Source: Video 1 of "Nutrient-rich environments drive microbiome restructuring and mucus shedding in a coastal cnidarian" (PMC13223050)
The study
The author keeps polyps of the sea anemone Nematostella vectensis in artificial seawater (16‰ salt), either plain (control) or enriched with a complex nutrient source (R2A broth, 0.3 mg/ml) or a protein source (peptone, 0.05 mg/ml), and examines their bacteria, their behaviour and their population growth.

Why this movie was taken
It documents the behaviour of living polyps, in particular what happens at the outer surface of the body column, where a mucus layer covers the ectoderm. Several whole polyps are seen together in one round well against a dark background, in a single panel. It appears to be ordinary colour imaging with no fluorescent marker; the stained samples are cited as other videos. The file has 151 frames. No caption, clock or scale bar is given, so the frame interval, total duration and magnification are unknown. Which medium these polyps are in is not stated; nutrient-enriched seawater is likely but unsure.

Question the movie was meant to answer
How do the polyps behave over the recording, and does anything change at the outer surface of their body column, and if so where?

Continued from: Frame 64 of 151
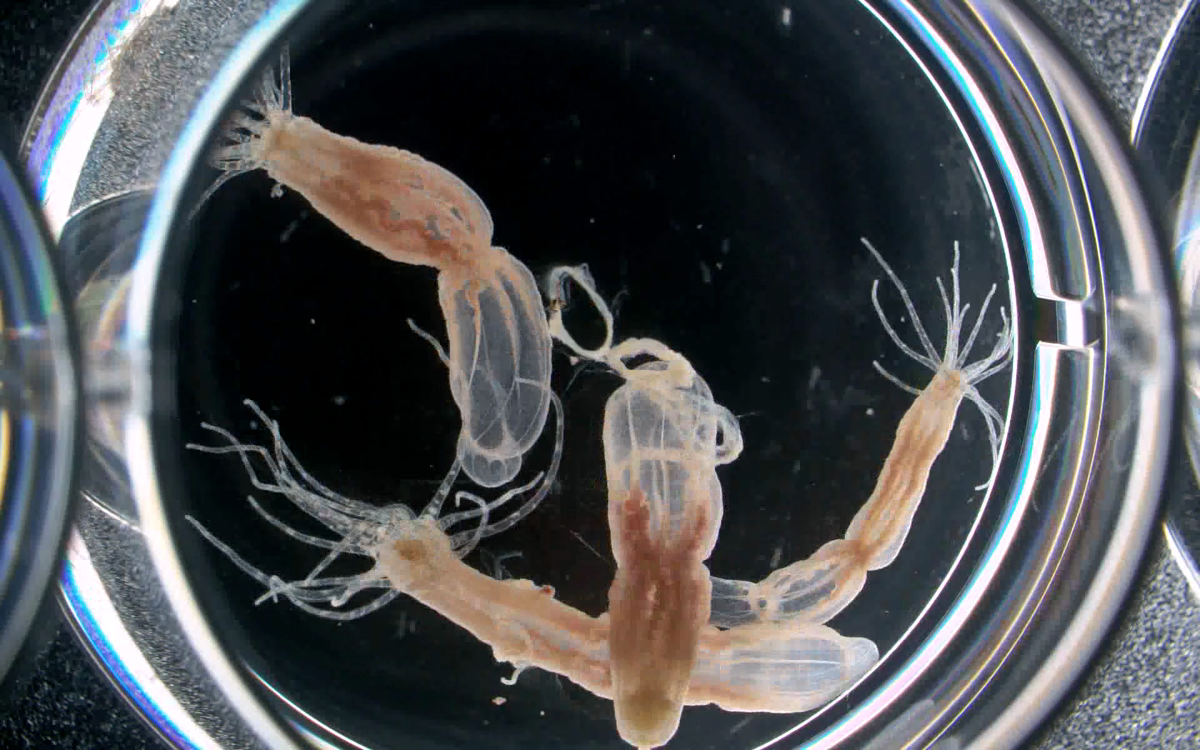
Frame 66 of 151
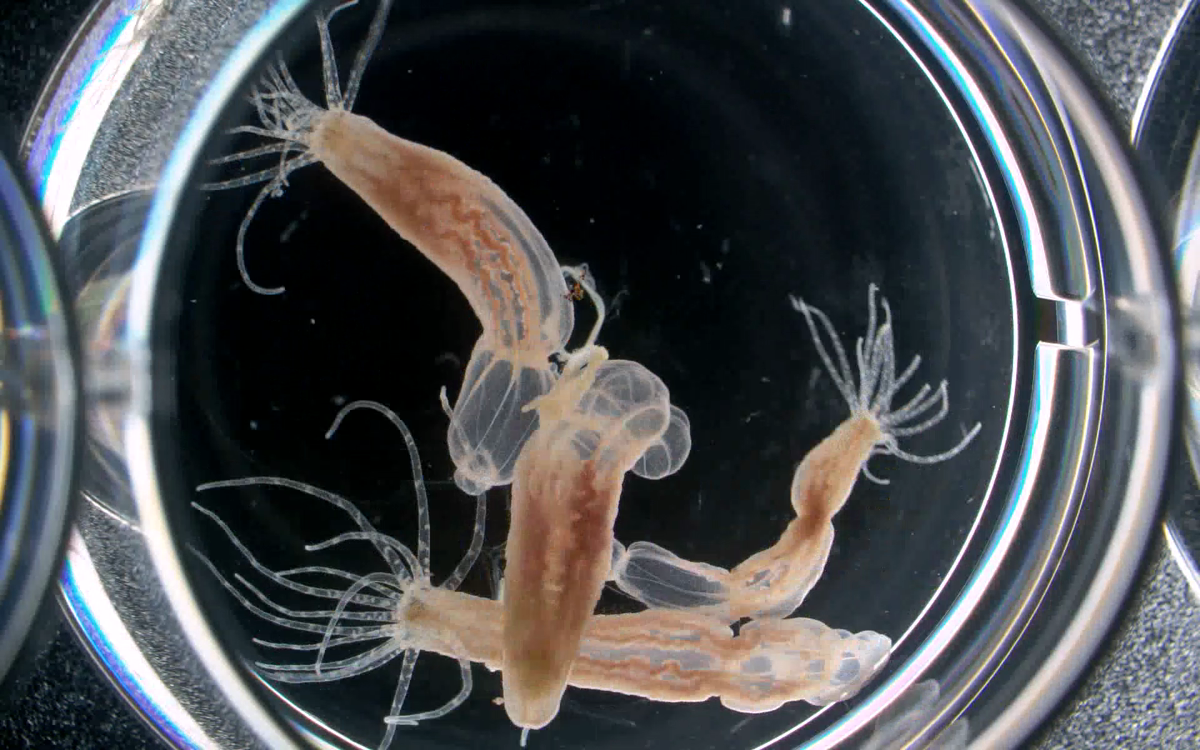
The shed collars now move when a foot presses against them, so the freed mucus acts as a soft, sticky strand. The largest polyp swings sideways with its crown still withdrawn, and its physa curls over its flank into several clear chambers, as circular muscles probably squeeze fluid between them. The collar at its foot shifts with it and folds from an open ring into a crumpled band, while the far loop, holding the brown clump, shifts less. This suggests adhesion, though simple pushing would look similar.

The neighbour's waist opens as its opaque column extends footward and its physa shortens, so gut fluid and mesenteries probably moved past the relaxed constriction. The edge polyp does the reverse: one constriction forms in its physa, then several bead it. The small polyp draws its crown back from the well wall, and its column waist deepens nearer the tentacles.

The edge polyp's column looks smooth near its crown, but the largest polyp now covers the clump's former position, so shedding there cannot be judged.

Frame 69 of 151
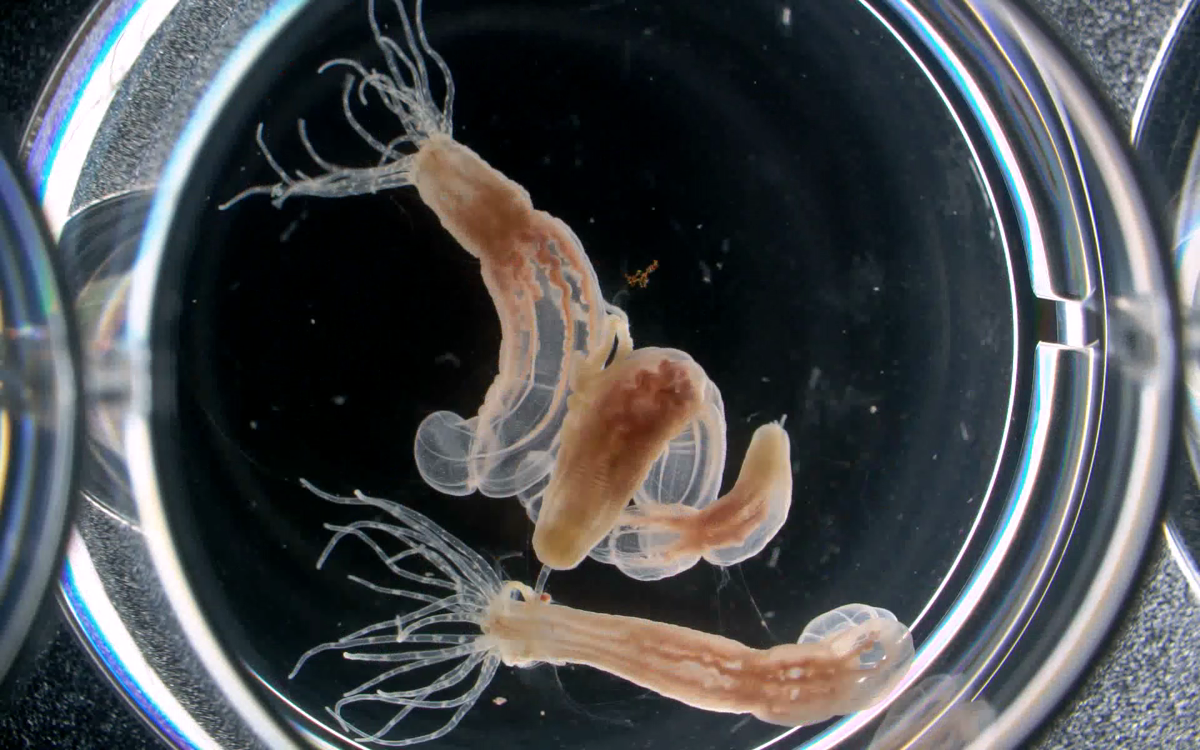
The edge polyp is backing through its own mucus collar. As the largest polyp swings off it, the edge polyp's neck comes into view encircled by a pale cuff, with a raised loop on one flank, a lump on the other and a reddish particle attached. The crown then draws back toward this cuff, which hardly moves in the well. The coat is therefore loosening here too, below the tentacles, but has not been shed. Fine threads near the small polyp's foot may be mucus strands.

The small polyp curls in its tentacles until only a few tips protrude, and its mesenteries bunch as the column shortens, so longitudinal muscles are probably pulling the crown inward. The largest polyp stays withdrawn, its dark gut region packed footward beside swollen physa chambers. The neighbour's foot changes from one lobe to several as constrictions form, while the edge polyp's physa pinches and folds over.

The brown clump comes free as the old collar chain shifts, so any mucus hold on it was weak.

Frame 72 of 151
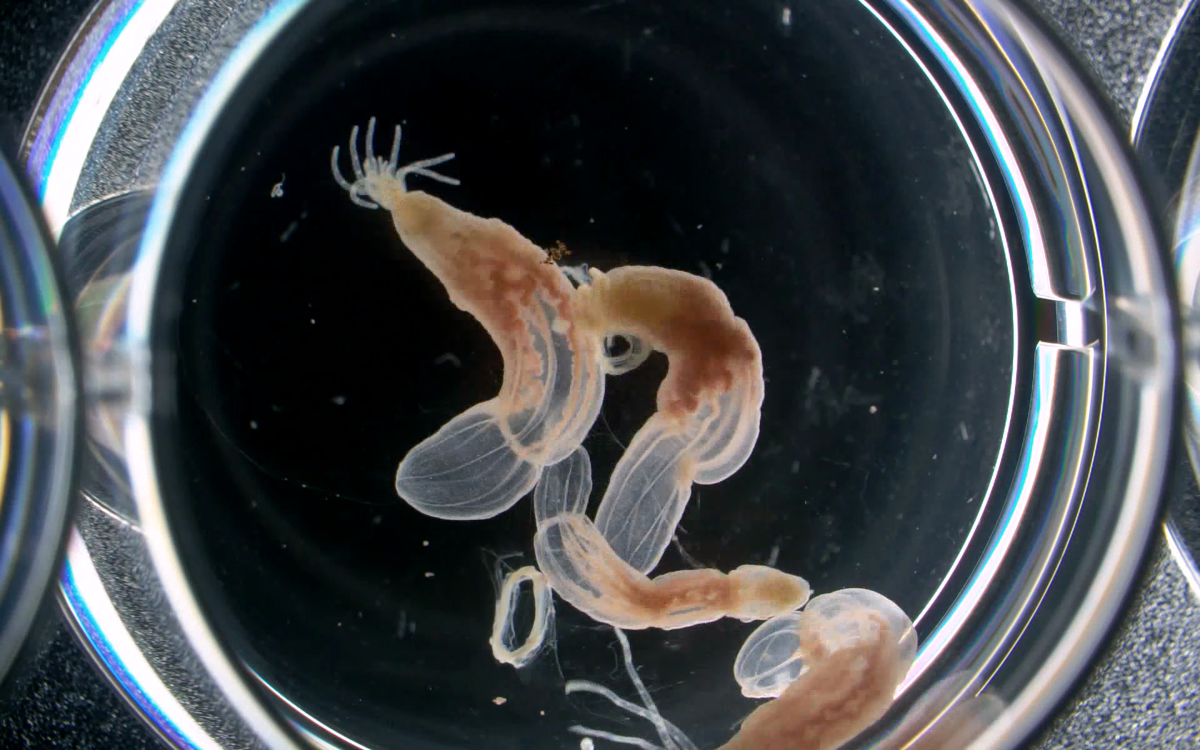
The edge polyp sheds its mucus collar, the clearest case so far. First its tentacles shorten and bunch until the crown is threaded through the cuff, which holds its place where the neck had been. Within the next frame step the polyp has pulled out and swung its front away, and an intact, empty ring remains, trailing clear film and fine threads. Longitudinal contraction probably narrowed the crown enough to slip free, so the coat comes off headward, over the tentacles. The ring is then almost still, which supports reading the older rings as shed collars.

The neighbour collapses its crown in the same step as the edge polyp. That synchrony, also seen at an earlier shedding, suggests a shared disturbance, though chance remains possible. Its physa fills into one large lobe, then a constriction sharpens at its base as the tentacles partly re-extend.

The largest polyp, still withdrawn, bends over to the old collars while its physa lengthens. The small polyp also stays closed, with a waist forming behind its front end.

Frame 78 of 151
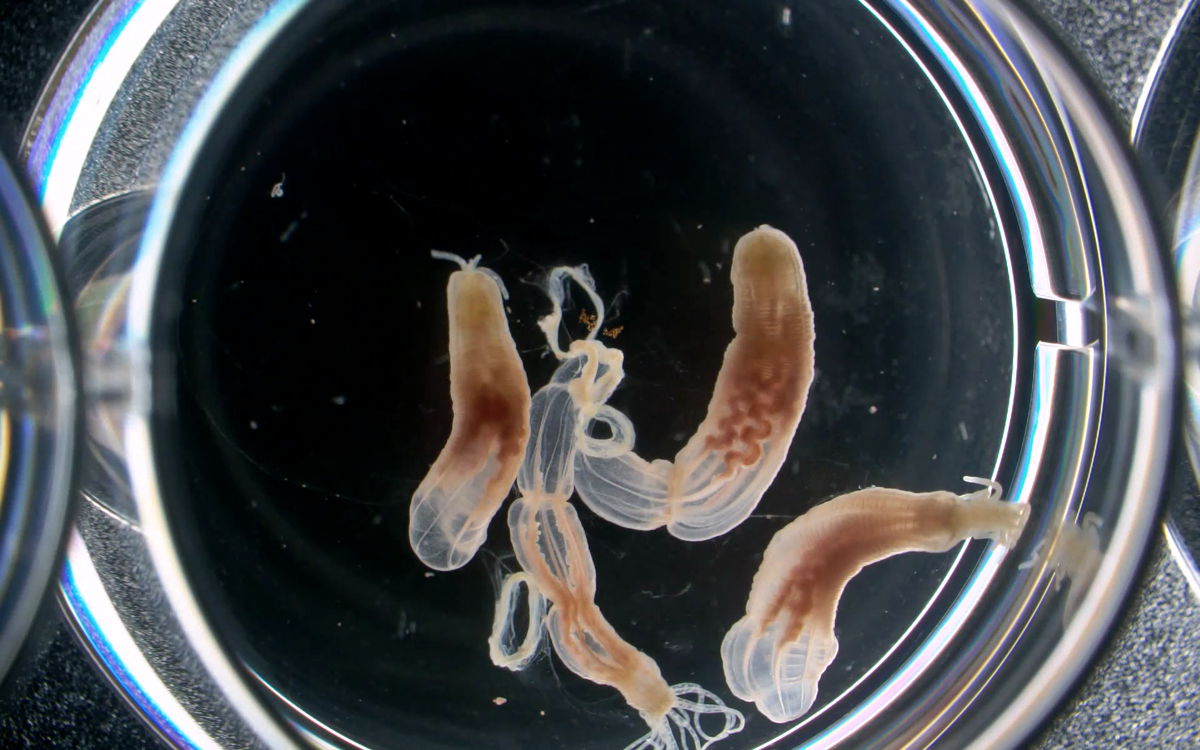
The polyps swap between withdrawal and extension, and no further mucus ring is shed. The slender polyp beside the newest empty collar reopens its crown and lengthens, its mesenteries stretching into separate ribbons as longitudinal muscles probably relax and fluid refills the tentacles. The polyp across the old collar chain does the opposite: it collapses into a squat mass, briefly reopens its crown, then withdraws again, while its large physa pinches and empties. The slender polyp's crown brushes the physa of the polyp at the well wall, which then becomes more lobed and swings its crown onto the wall; touch may contribute, but spontaneous movement is equally possible.

The largest polyp straightens with its crown still drawn in. Its physa waist opens, then re-forms, and crosswise creases near its front suggest body-wall wrinkling, a reminder that not every band is mucus.

The newest collar stays put, and the old chain, uncovered as columns move away, persists with the brown material. Shed mucus therefore holds together without a body inside it.

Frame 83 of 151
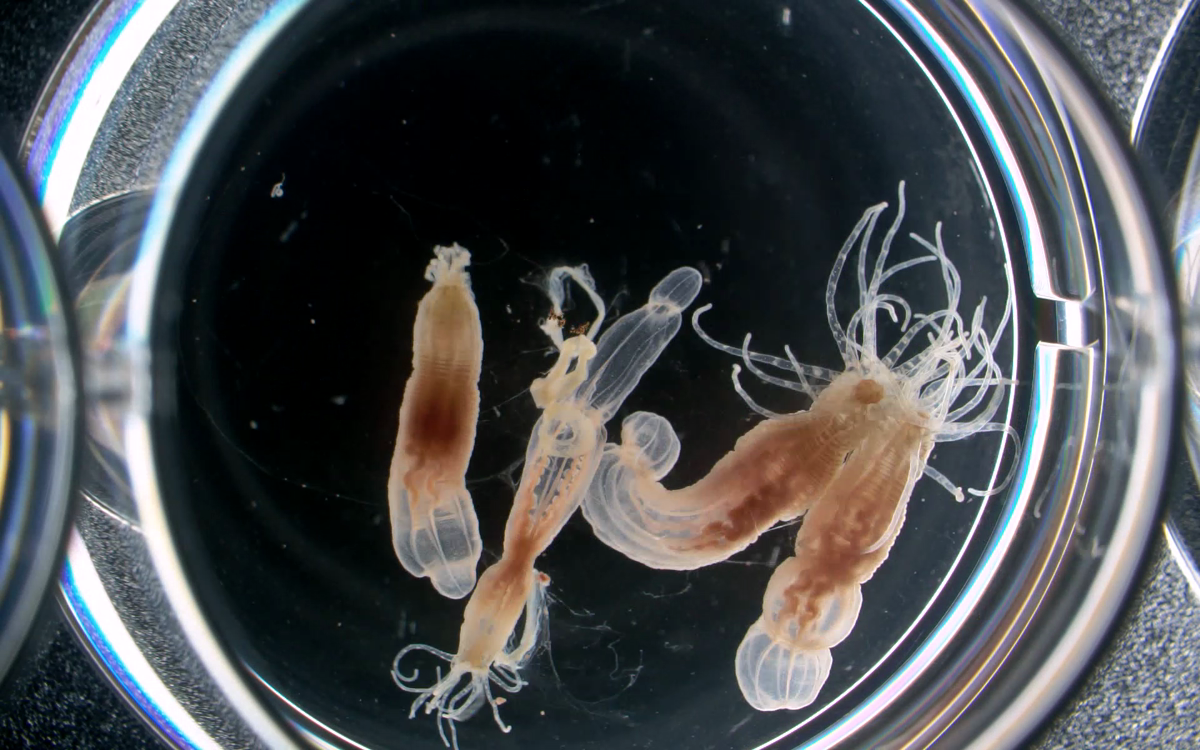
The largest polyp ends its long withdrawal and returns to a feeding-ready posture. A tight bunch of tentacles emerges from its front, the full crown fans out within the next frame step, and the polyp then bends over to lie against the well-wall polyp's open crown. Longitudinal muscles probably relax while gut fluid refills the hollow tentacles. Meanwhile the waist in its physa moves tipward, leaving a small terminal bulb: peristalsis may help send fluid headward.

The slender polyp's physa lengthens in steps past the old collar chain and pinches off its own tip bulb, while another waist tightens mid-column. The chain shifts only slightly as the foot slides along it, so adhesion there is weak. When this polyp's front swings across the newest collar, the ring stays almost in place.

The remaining polyp pokes out a few bunched tentacles as its physa bends and shrinks. Fine threads briefly project from the largest polyp's ragged flank, probably loosened mucus, but no new cuff is clear; its extending neck looks smooth.

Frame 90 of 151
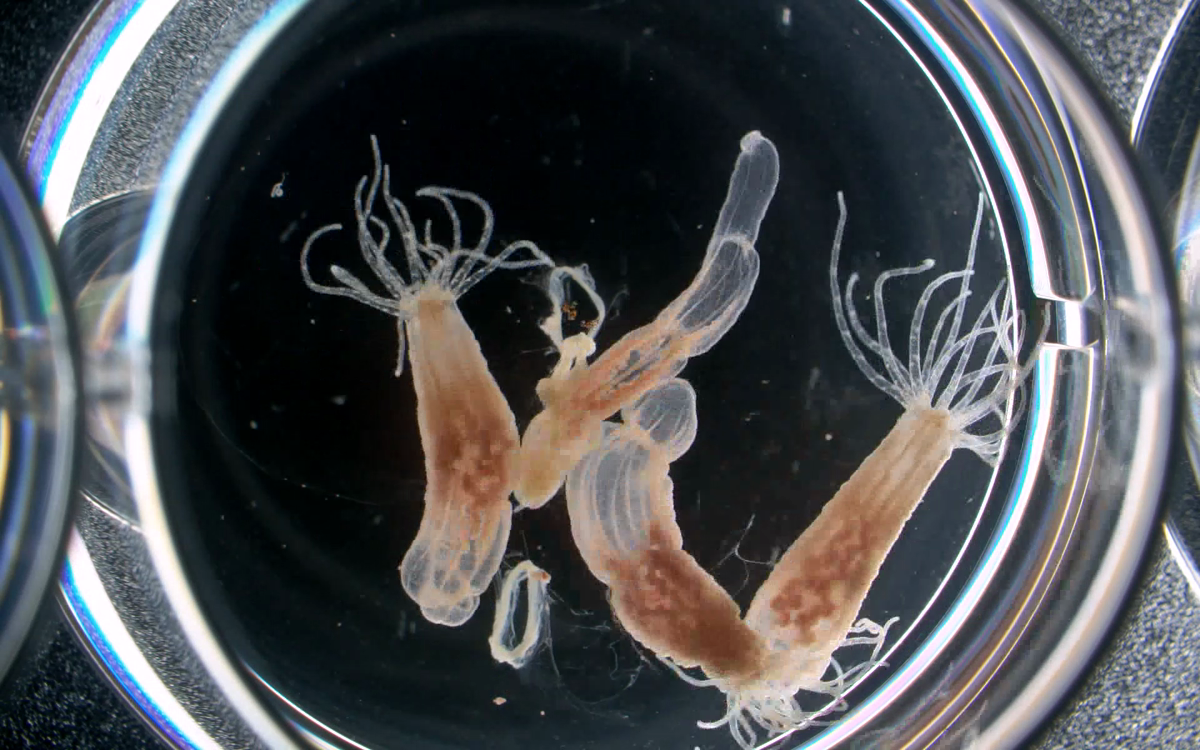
The polyps change posture without shedding another collar. The polyp that had shown only a tight tentacle bunch opens its full crown within one frame step. Its packed gut region later spreads into patches as its physa shortens, so relaxing longitudinal muscles and moving gut fluid probably redistribute its contents.

The slender polyp does the reverse: its column shortens and its tentacles disappear into a blunt front. At the other end its physa stretches, and beaded mesenteries extend into formerly clear regions as constrictions shift. Probably longitudinal contraction drives contents footward while circular muscles keep the foot long.

The largest polyp swings its open crown off the well-wall polyp's crown to near that neighbour's foot. The well-wall polyp stays open, so such contact does not reliably trigger withdrawal.

The newest collar stays put as the slender front retreats past it, and a tentacle reaches the old chain without visibly dragging the brown clump. Fine threads persist between columns, but no new cuff is clear.

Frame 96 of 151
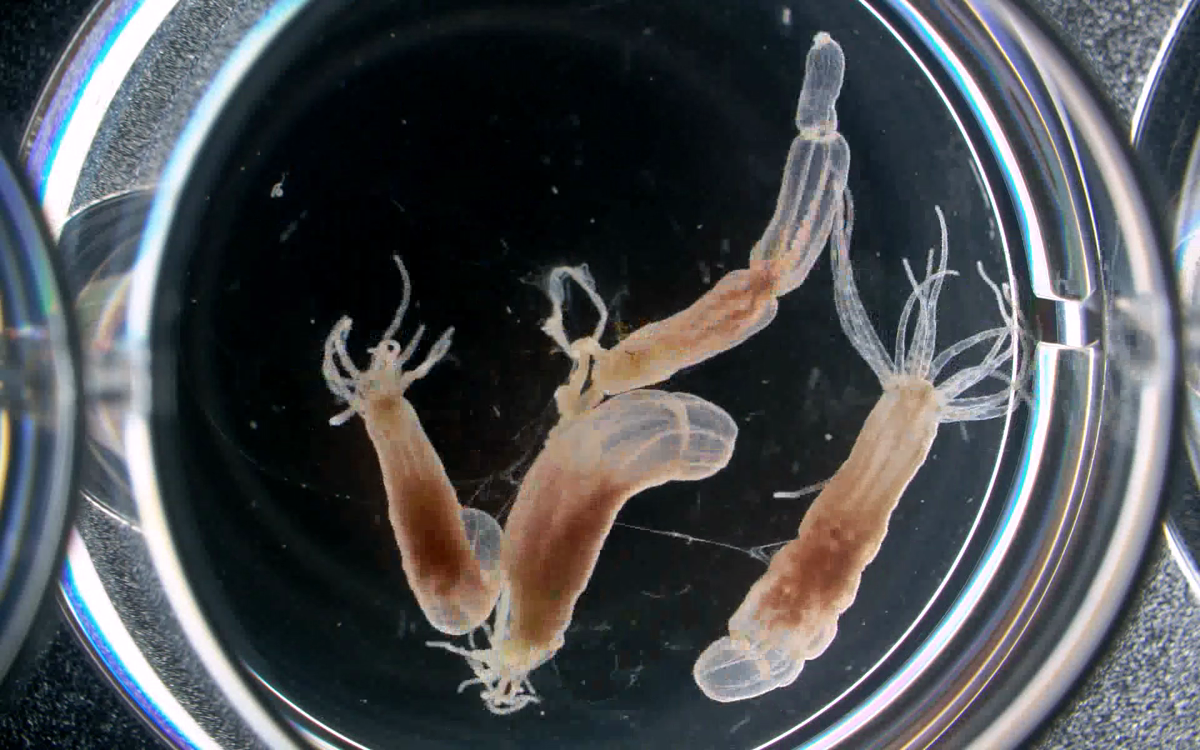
The polyps pull apart, and mucus between them is drawn into a strand. As the largest polyp swings its open crown off the well-wall polyp's foot, loose threads beside that polyp straighten into a fine line between the two columns, so the mucus is probably cohesive and sticky. No new collar is shed.

The slender polyp stays closed and creeps foot-first: its clear physa lengthens and beads while its blunt front, which had lain across the old collar chain, pulls back out beside it. The chain shifts only slightly. It may have been draped over the column or around it.

The polyp on the far side collapses to a stump in one frame step, its physa ballooning as gut fluid is probably forced footward, then reopens its crown in the next. The others do not follow, so a shared disturbance is unlikely here. It then narrows, with its physa folded aside.

The largest polyp ends with its tentacles bunched beside the newest collar, now mostly hidden.

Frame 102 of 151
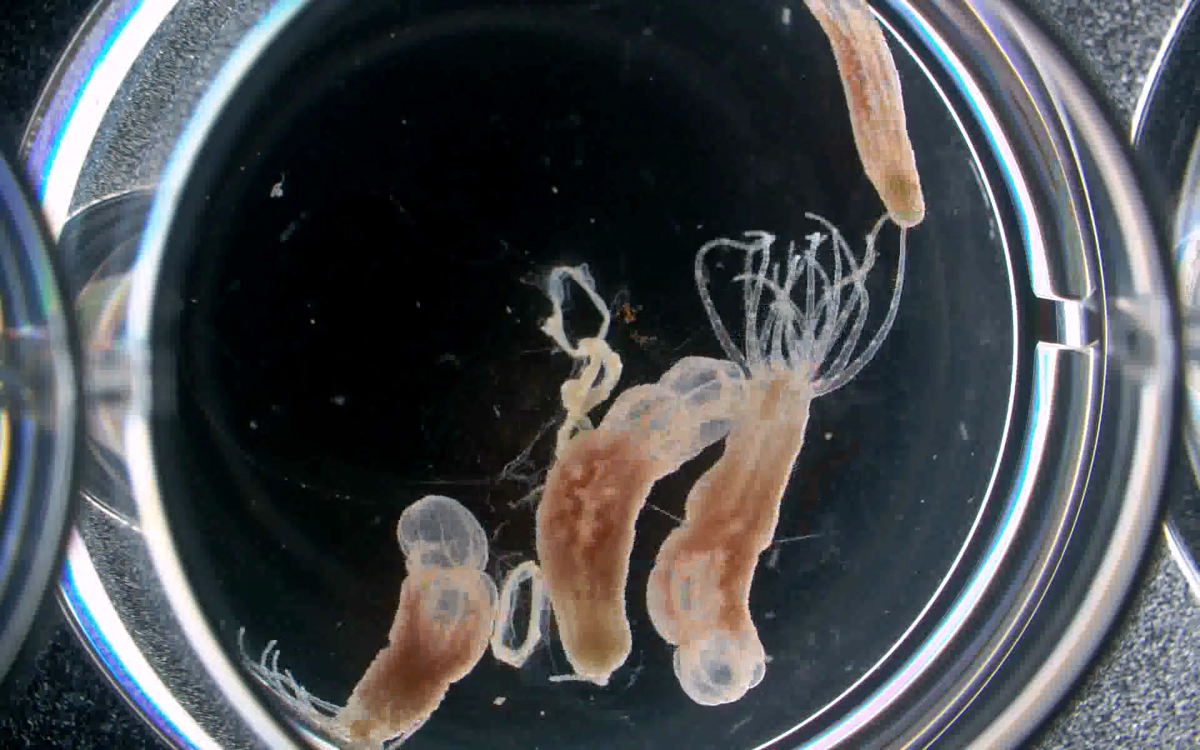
The polyps relocate and change posture without shedding another collar. The slender polyp, still closed, keeps creeping foot-first: its physa leaves view along the well wall and its blunt front slides off the old collar chain, which stays behind. The chain therefore held this column weakly, if at all. The front then passes through the well-wall polyp's crown, whose tentacles bend and end up touching it, yet neither animal collapses, so contact again fails to trigger withdrawal.

The largest polyp draws in its tentacles, while waists re-form in its physa until it is beaded, consistent with renewed circular contraction. The far-side polyp whips its crown to the opposite well wall in one frame step, and these movements uncover the newest collar as an intact, empty ring.

The mucus strand persists between columns and now projects beyond the well-wall polyp's outer flank, so it may cross that body rather than end there. One tentacle reaches the brown clump, then retracts without carrying it off.

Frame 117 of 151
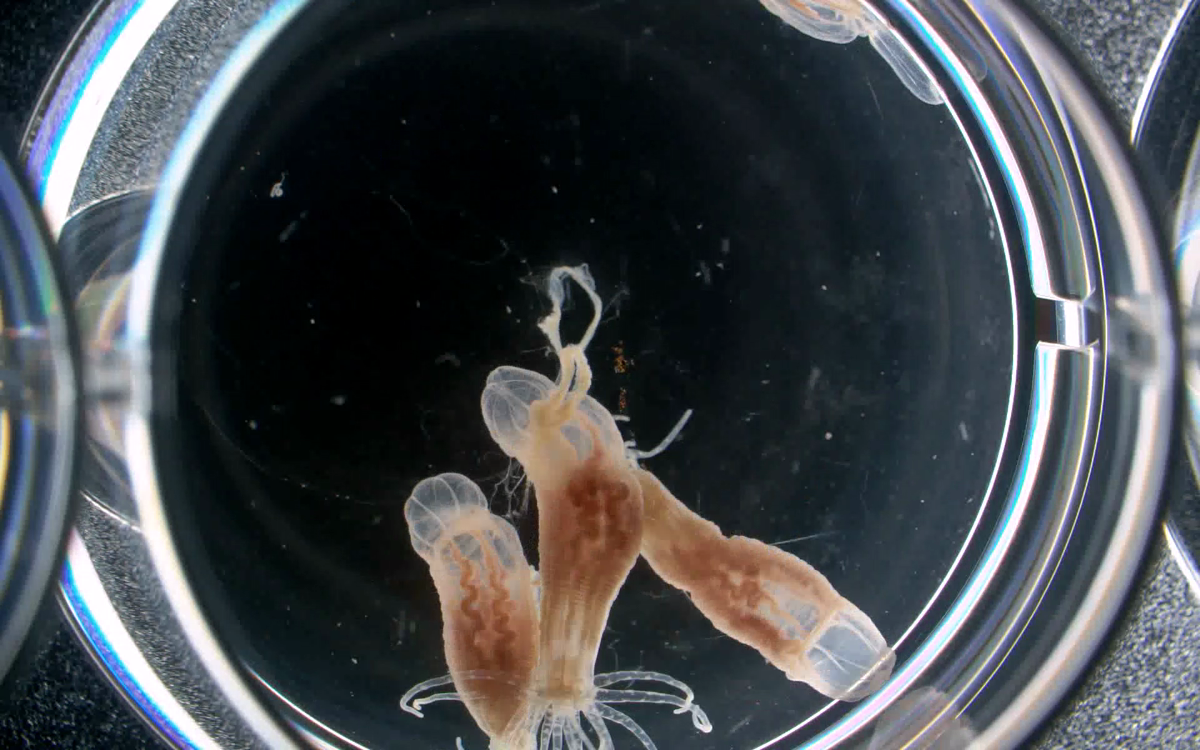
The largest polyp reopens while its foot becomes entangled in the old collar chain. Its physa bends away from the well-wall polyp and bulges to both sides of the chain, whose middle ring hangs as two strands across a waist while the small end coil lies against the column's flank; the upper loop barely shifts. The shed mucus is therefore flexible and cohesive, but whether it grips the foot or merely drapes over it is unclear. Tentacle tips then emerge and the crown fans out within one frame step as the column lengthens, consistent with hydraulic refilling.

The well-wall polyp does the opposite, bunching its tentacles until few protrude while its physa stretches to the wall. The far-side polyp's physa elongates, then constricts again, and its mesenteries buckle into zigzags. The slender polyp returns foot-first with its front out of view.

The brown clump rides against the largest physa, then trails into a string, perhaps held by mucus. No new collar is shed. The fine line past the well-wall polyp's flank stays fixed as that body moves, so that part may lie on the well rather than join columns.

